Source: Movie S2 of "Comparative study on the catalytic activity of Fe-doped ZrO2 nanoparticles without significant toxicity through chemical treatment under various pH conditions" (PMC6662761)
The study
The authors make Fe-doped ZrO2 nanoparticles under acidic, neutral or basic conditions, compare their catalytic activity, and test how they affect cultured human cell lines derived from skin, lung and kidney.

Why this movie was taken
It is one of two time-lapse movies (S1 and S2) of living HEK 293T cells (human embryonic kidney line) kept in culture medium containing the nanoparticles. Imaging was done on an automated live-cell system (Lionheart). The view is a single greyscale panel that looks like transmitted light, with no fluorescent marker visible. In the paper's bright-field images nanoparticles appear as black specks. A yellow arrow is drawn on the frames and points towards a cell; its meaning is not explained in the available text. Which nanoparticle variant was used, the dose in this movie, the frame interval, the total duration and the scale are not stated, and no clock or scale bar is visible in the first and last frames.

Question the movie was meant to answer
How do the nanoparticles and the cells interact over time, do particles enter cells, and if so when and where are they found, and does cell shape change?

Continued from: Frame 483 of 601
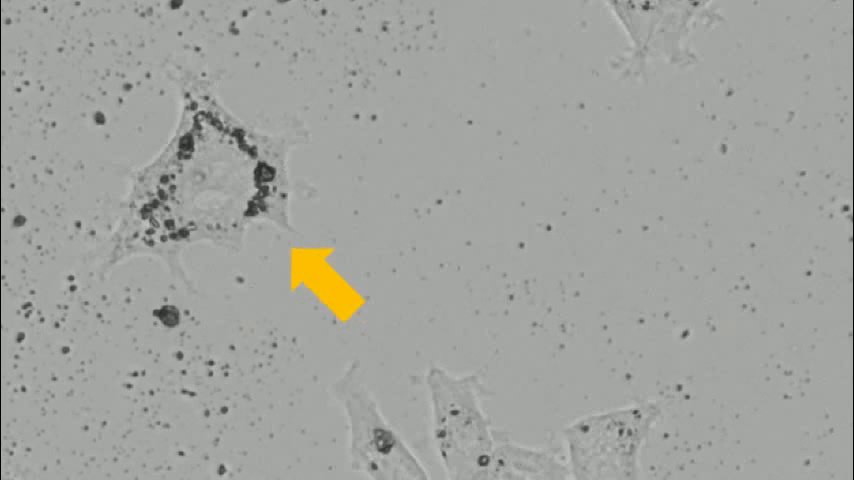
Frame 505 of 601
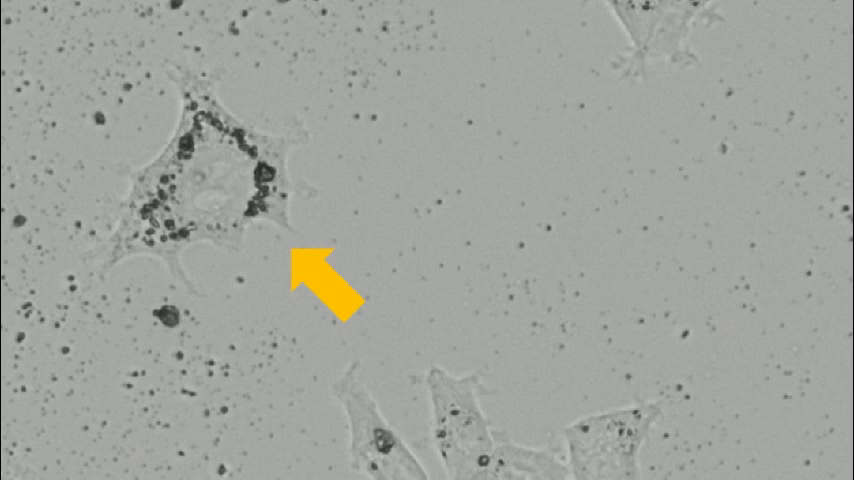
The cells show no new behaviour, because this is the same held time point; it cannot show whether the arrowed cell has stopped crawling or its cargo has stopped redistributing.

The held view does refine the cargo reading. A row of small granules runs along the cell's lower side, between the loose group and the compact clumps, so the load still borders the clear centre almost all the way round even in this broad shape. The cargo has therefore loosened mainly into the widened lobe, while the centre continues to exclude it, as a nucleus would. Inside lie a pale oval and the smaller rounded body with a distinct rim. Nucleoli or overlying vacuoles both remain possible.

A large settled aggregate lies just beyond the cell's lower foot, apparently not yet contacted, making it a useful test of capture.

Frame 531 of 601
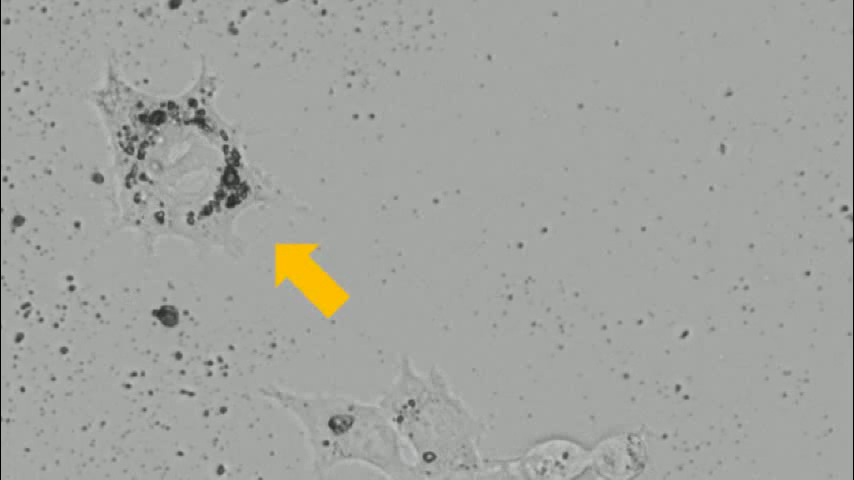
The arrowed cell has crawled deeper into the speck-rich dish and drawn its scattered cargo back around a rounder clear centre, dense on the rear side and looser, in small groups, toward the front. The cell is still broad, with two horn-like processes and a thin fringed margin, so confinement in a narrow cell cannot explain this ring. Dynein gathering endosomes or lysosomes around the nucleus, as known for late endosomes elsewhere (PMC7737607), fits better, though nuclear repositioning could contribute. Several elongated pale bodies remain inside.

The cell withdrew its lower foot without taking the large settled aggregate, so proximity does not guarantee capture. One aggregate has gone from ground now beside the front, and another lies further along that edge, perhaps pushed there.

At the right of the lower group, two rounded cells touch at a narrow junction, each carrying small aggregates, where only one spread cell was evident before. They could be daughters sharing cargo after mitosis; a second neighbour coming from outside the view and rounding independently would look similar. The other lower cells have closed their gap, and the upper cell has left view.

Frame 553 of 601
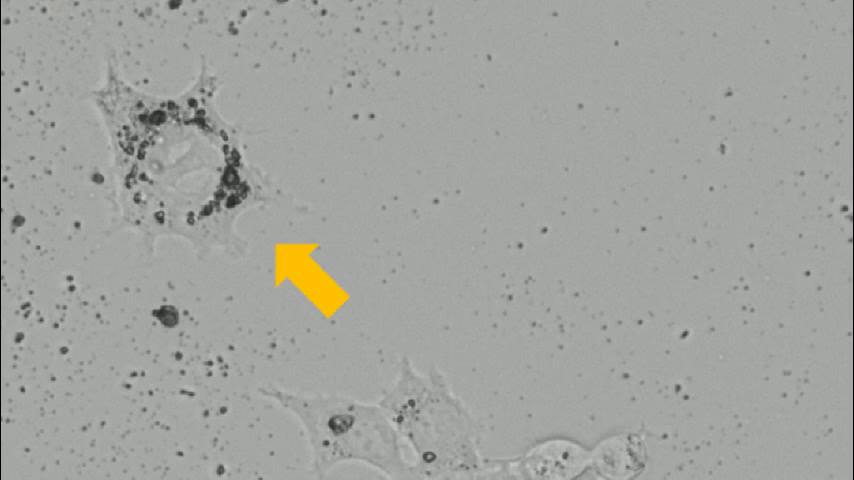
The cells show no new behaviour, because this is the same held time point. The unchanged ring and margins do not mean that cargo transport or crawling has stopped, and the paired cells cannot yet be resolved as dividing or not.

The held view does sharpen two readings. In the arrowed cell, the lower margin is scalloped into smooth inward arcs between small feet, as expected where contractile tension pulls the edge between discrete adhesions, so anchorage appears intact under a heavy load. Fine granules fill the horn-like corner beyond the ring, so part of the particulate material, or ordinary organelles, lies outside the perinuclear zone.

The touching lower cells are not perfect spheres: the outer one keeps a pointed edge and the inner one a thin connection toward its spread neighbour. That would fit daughters starting to respread, or two partly detached neighbours. No midbody can be made out, so division remains unproven.

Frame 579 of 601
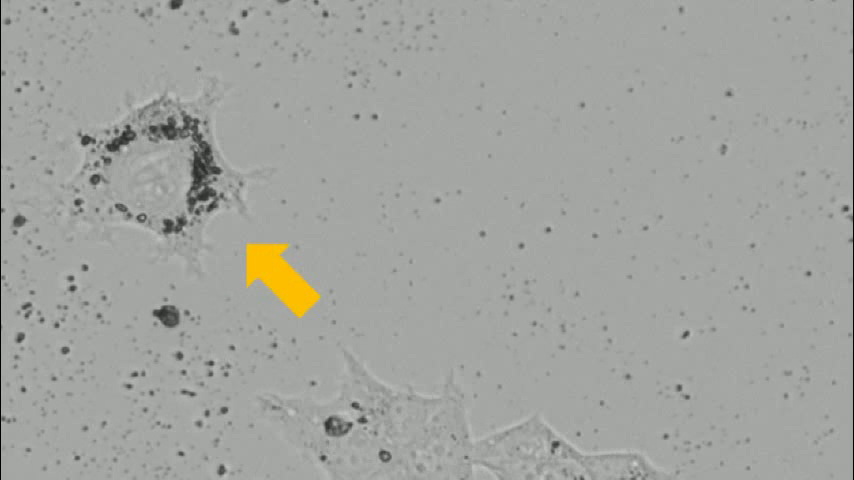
The arrowed cell keeps crawling into the speck-rich dish, swapping its horn-like processes for a rounded, fringed lobe and a thin advancing margin. Its cargo is lopsided: a dense band presses along the rear of the clear centre, with single aggregates toward the front. Vesicles held behind a forward-set nucleus would fit, with dynein and rearward actin flow both possible causes. One settled aggregate that lay just outside the front now sits within the cell's outline at almost the same spot, so the cell has overrun it without yet visibly transporting it. Lying inside the outline therefore does not prove internalisation.

The touching lower pair has probably respread: two flat, angular cells lie there side by side, carrying small aggregates. This argues against early death and strengthens the case for daughters after mitosis, though no midbody confirms it. Their neighbours have pressed together until the boundary is unclear, so which cell holds the small aggregates near the large one is uncertain. Every visible cell is spread.

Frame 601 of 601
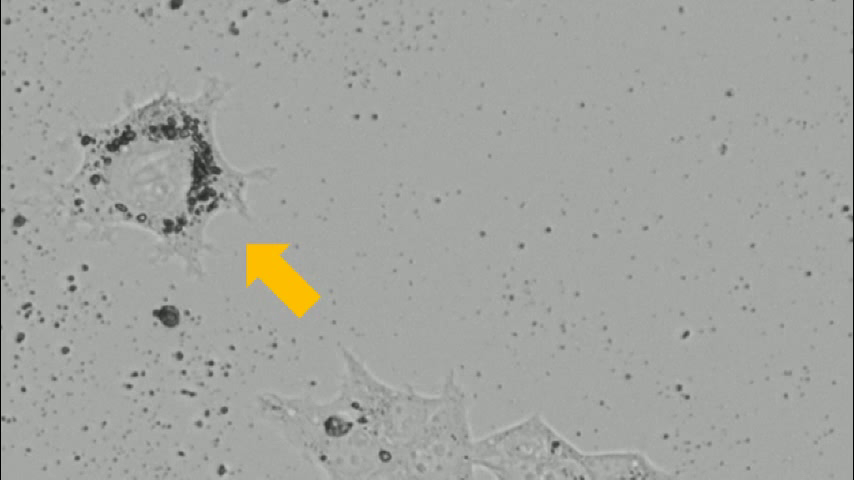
The cells show no new behaviour, because the movie ends on this same held time point, so the still margins and cargo do not mean that crawling or transport has stopped.

Across the sampled time points, the arrowed cell kept its load through repeated reshaping and migration, and the aggregates kept returning to the border of the clear, probably nuclear, centre. Perinuclear endosomes or lysosomes remain the best explanation, but entry itself was never seen: the cell was already loaded at the start, and a projected view without a membrane or lysosome marker cannot exclude surface cargo. The cell does gather particles as it goes: the ground it crossed has lost about three quarters of its specks while unvisited dish kept nearly all, and its dark load has grown by roughly a third. Collection is incomplete, since the large settled aggregate still lies on the dish.

Shape changed continually, as in motile cells, and the rounded cells seemed to respread. The visible cells therefore show no lasting collapse, although a few cells without an untreated comparison cannot rule out subtler toxicity.

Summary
HEK 293T cells crawl by extending actin-rich margins, gripping the dish through integrins and pulling in their rear, so they overrun and gather settled Fe-doped ZrO2 aggregates. Times are frame numbers; the real interval is unknown and the movie dissolves between 13 sampled time points.

The arrowed cell was already loaded at frame 1, with aggregates flanking a clear centre. By frame 73 they formed a crescent, and specks beside the cells had begun to disappear. By frame 217 the cell had left the upper group and entered speck-rich dish, its load in three groups around a probable nucleus. At frame 339 the load formed a close ring; at 483 it loosened as the cell broadened; by 531 it had regathered, and at 601 a dense band lay along the rear. Dynein-held endosomes or lysosomes probably explain this, with cell shape and actin flow contributing. The middle of three lower cells was round at 387 and probably respread by 457; a touching rounded pair at 531 had probably respread by 579.

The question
The movie answers partly. Cells and particles interact persistently: the arrowed cell carries its load through migration and reshaping (frames 1, 217, 339, 483, 601), its dark load grows by roughly a third, and aggregates repeatedly border the probable nucleus. This makes internalisation likely, but does not prove entry, because uptake was never caught and surface cargo cannot be excluded. Human osteoblasts do internalise zirconia nanoparticles within 24 h, but depth-resolved mass spectrometry was needed to show it (PMC9736599). When entry began cannot be answered: loading preceded frame 1. Collection continues but is incomplete; the large aggregate below the cell stays on the dish at 601. Shape changes repeatedly, without lasting collapse in visible cells. Without untreated cells, particle effects cannot be separated from normal motility.

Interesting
First, the arrowed cell leaves a cleared track. The dish it crossed falls from about 190 detectable specks at frame 1 to 45 at 601, and the loss advances with the cell, while two unvisited areas keep 95% or more. I am confident that cells clear it, as motile cells clear bead monolayers in phagokinetic assays (PMC2195451), but not of how much is swallowed, stuck to the surface or pushed aside. Tracking fluorescent particles with and without actin or endocytosis inhibitors would test it.

Second, the arrowed cell holds far more aggregates than its lower neighbours: at frame 339 its dark particle area is about eight times that of the most loaded one. I am confident of the difference, which could reflect exposure, uptake capacity or dilution by division. Lineage tracking with single-cell zirconium measurement would separate these.

Third, rounded cells carried aggregates, and the touching pair at frame 531 became adjoining flat cells by 579. Division with shared cargo is plausible, with moderate confidence: in companion movie S3 two loaded cells each round, appear next as a joined pair and then spread as two loaded cells. The rounding at 387 is less certain, because in companion movie S1 a loaded cell rounds and respreads without visibly dividing. Frequent imaging with histone and lysosome markers would show whether mitosis occurs and how cargo is partitioned.

